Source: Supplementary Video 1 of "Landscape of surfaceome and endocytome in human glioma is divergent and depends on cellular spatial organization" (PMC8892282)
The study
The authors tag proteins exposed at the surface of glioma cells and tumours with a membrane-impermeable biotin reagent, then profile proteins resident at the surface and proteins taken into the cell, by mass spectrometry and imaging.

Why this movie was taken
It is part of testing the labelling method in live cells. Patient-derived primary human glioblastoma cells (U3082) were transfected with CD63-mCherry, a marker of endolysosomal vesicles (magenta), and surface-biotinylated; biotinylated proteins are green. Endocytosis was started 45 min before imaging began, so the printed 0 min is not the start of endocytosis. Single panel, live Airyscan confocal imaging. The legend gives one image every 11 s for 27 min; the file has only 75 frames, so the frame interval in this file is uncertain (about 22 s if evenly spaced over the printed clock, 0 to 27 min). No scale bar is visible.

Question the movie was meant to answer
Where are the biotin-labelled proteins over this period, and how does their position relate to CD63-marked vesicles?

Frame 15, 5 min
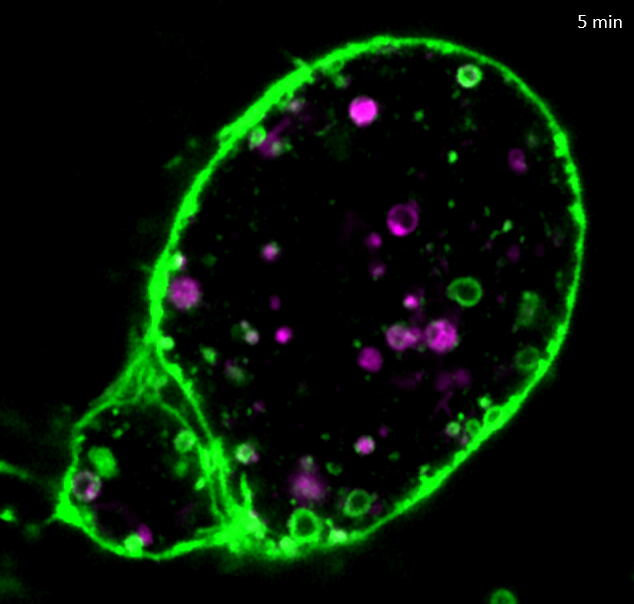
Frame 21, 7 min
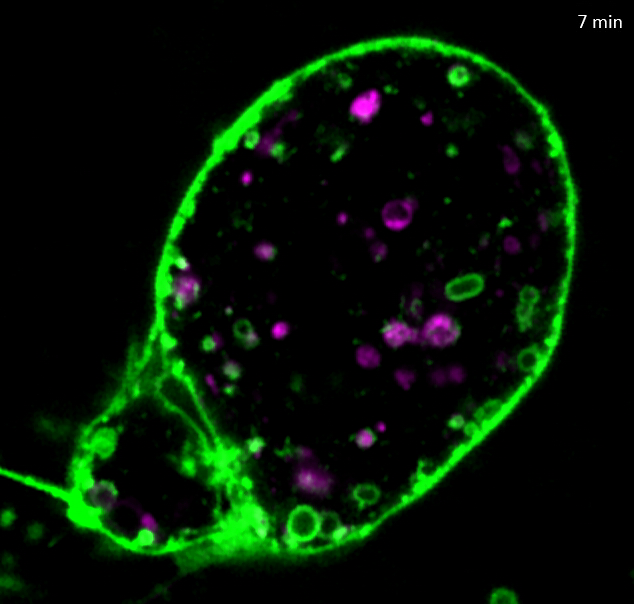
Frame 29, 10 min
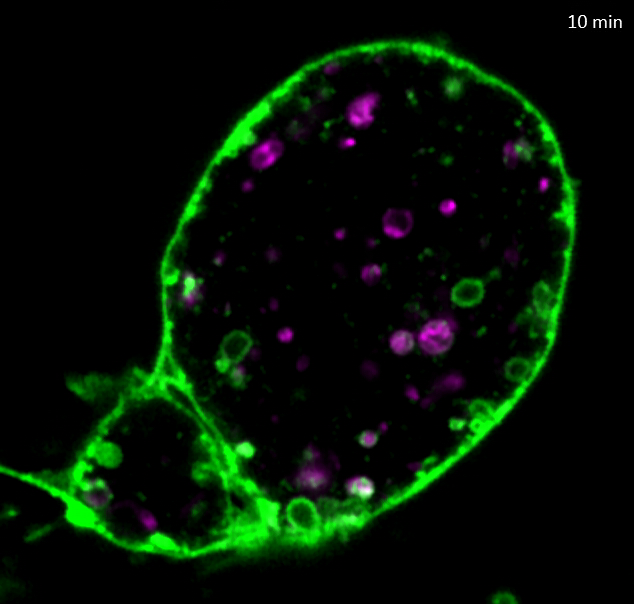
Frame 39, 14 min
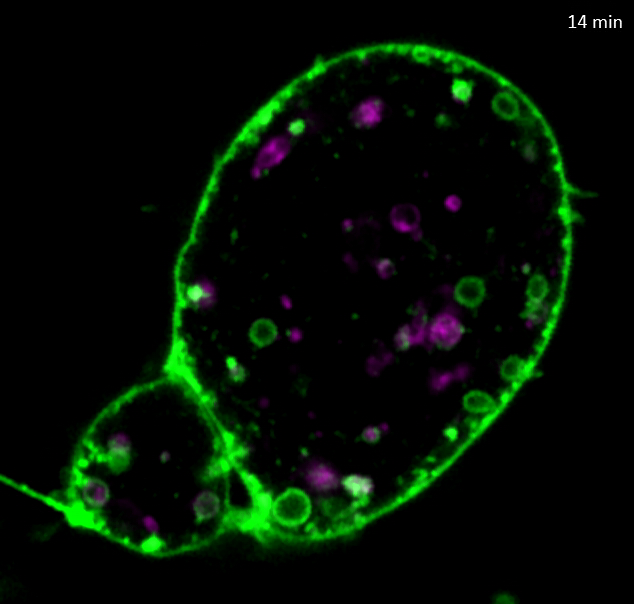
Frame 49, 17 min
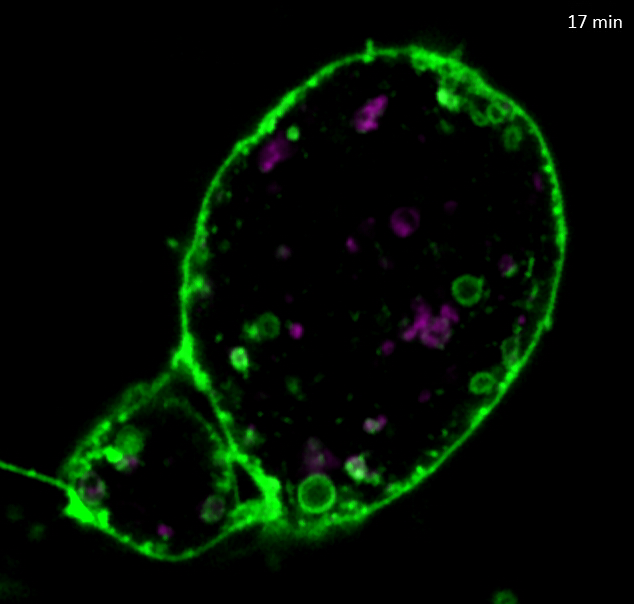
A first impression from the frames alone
A single sorting-type tubule is held for minutes and regrows from the same endosome. Seen: a thin biotin tubule extends from one pole at about frame 22, stays through most frames to 41, fades and lengthens again, then folds along the vesicle by frame 49. A small CD63 body often lies near its tip. Known: recycling tubules usually form and cut within seconds to tens of seconds. Inference: scission may be stalled, or the tip may be tethered to a late compartment, microtubule or ER. Frame spacing of about 22 s could merge several short tubules into one.

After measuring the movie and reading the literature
A long-lasting membrane tube on one vesicle
In one glioma cell, one roughly micrometre-wide vesicle carrying labelled surface proteins pushed out a thin membrane tube that was seen at the same spot in nearly every picture for about seven minutes, although pictures 22 seconds apart cannot show whether it was always the same tube.

The tests that would settle the mechanism are missing: one-second imaging, and sorting, actin, ER or microtubule markers. What follows concerns one vesicle in one cell in one movie.

The observation is real. A CD63-poor, biotin-rimmed vesicle near the central CD63 cluster is dumbbell-shaped at frames 10-12 and elongated at 17-21. At frame 22 a thin green tubule leaves its upper-right pole. Mean site signal rises from 0.03 of rim brightness in frames 12-21 to 0.37 in 22-42. A path tracer follows it in 19 of those 21 frames from nearly the same angle; a stricter ridge test finds it in 16 of 17 frames from 26 to 42. A broader band test, whose controls include neighbouring objects, puts it above every control in only 14 of 21. At about 22 s per frame this is about 7 min. Using the Fig. 1F bars, the tubule is roughly 1 um long.

The tubule dims in 33-39, brightens in 40-42, then curls down the vesicle from frame 43, earlier than the first reader wrote. Stubs at the original pole in 55-66 are visible by eye, but the strict test finds them in only 5 of 12 frames, and focus seems to shift. So I do not claim persistence beyond frame 42. Other poles also protrude briefly.

The interpretation is only partly supported. The tip lies in a CD63-rich place compared with other directions, but that place is almost as CD63-rich several frames earlier or later, so neighbourhood suffices. Stalled scission is untested: tubules could be cut and replaced between frames. Light or labelling effects are also open.

The likeliest account, an inference, is a macropinosome-sized sorting endosome with a persistent tubule-forming site. That class is known. WDFY2-labelled endosomal tubules are described as relatively long-lived and actin-stabilised, unlike short-lived bulk-recycling tubules, though I found no lifetime in minutes to compare. Macropinosomes carry retromer and F-actin tubulating subdomains. Tubule duration and collapse have been scored in spastin-depleted cells.

The source paper uses the movie to show cargo reaching CD63 vesicles; the passages read and Fig. 1F do not report tubules. Its second movie is a crop of the same pixels that excludes this vesicle, so there is no replicate. Three other vesicles, checked by eye, showed nothing comparable.

What remains new is a single clear instance. Whether the exit site outlives individual tubules is the question worth a faster movie.

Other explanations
1. Repeated short tubules from one site. For: dim 33-39, regrowth 40-42, bead near the curled end 46-48. Against: similar angle and position in consecutive frames 22-32. About 0.5; a variant of the best explanation.
2. Scission failure or stall. For: duration; folding without visible detachment resembles collapse, which a spastin study treats as likely failed fission. Against: no fission marker or control; folding has other causes. About 0.2, untested.
3. Tip tethered to a CD63 body. For: CD63-rich spot. Against: time-shifted red nearly as high; tip no steadier than the vesicle; tip/vesicle correlation 0.78 in y but 0.01 in x. About 0.1. Microtubule or ER anchoring untested.
4. Unrelated tubular carrier beside the ring. Against: meets the rim in almost all frames. About 0.05.
5. Focus. It cannot create the sharp tubule in 22-42 (about 0.03), but may explain the dim frames and the late stubs: the ring looks filled from about 52. About 0.4 for those.
6. Light damage, biotin labelling or a multivalent label prolonging the tubule. Green falls through the movie; passages read do not say how biotin was made fluorescent live. About 0.25, untested.
Rivals overlap, so these do not sum to 1.

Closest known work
PMC6599030 (opened): nearest. WDFY2-labelled early-endosome tubules, relatively long-lived, actin-stabilised, mean length 0.74-0.85 um in controls; vesicles pinch off. Same: a persistent tubule of similar length on a rounded endosome. Differs: RPE1 cells, markers, fast imaging; I found no lifetime in minutes in the passages read. Left as new: only this instance, with bulk biotinylated cargo, a count in time of about 7 min, and the later curl.
PMC8325962 (opened): JIP4/Phafin2 tubulating subdomains on macropinosomes; described as highly dynamic, no comparable duration in passages read.
PMC5412567 (opened): SNX1 tubule duration and fate including collapse, prolonged on spastin loss; the numbers are in figures I did not see.
PMC9274145 (opened): coronin loss stalls bud fission.
PMC2576169 (opened): tubules form on and leave macropinosomes.
PMC8353527 (opened): tubule scission and LITAF; no match for lifetime words.
PMC6028553 (abstract only): HRS-WASH recycling.

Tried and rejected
CD63 tether at the tip: strong against rotated controls, mostly removed by the time-shift control.
Fixed anchor: tip standard deviation (2.5, 4.4 px) is larger than the vesicle's (1.4, 2.8 px).
Same site lasting about 16 min: not upheld by the strict test.
Tubule growth rounding the vesicle: the vesicle also rounded earlier without a tubule.
Broad-band control: contaminated, only 14 of 21.
Repeat in Movie 2: same pixels, vesicle outside the crop.
Splices or repeated frames: none by frame differences.
No census of tubule lifetimes was made; other vesicles were judged by eye only.

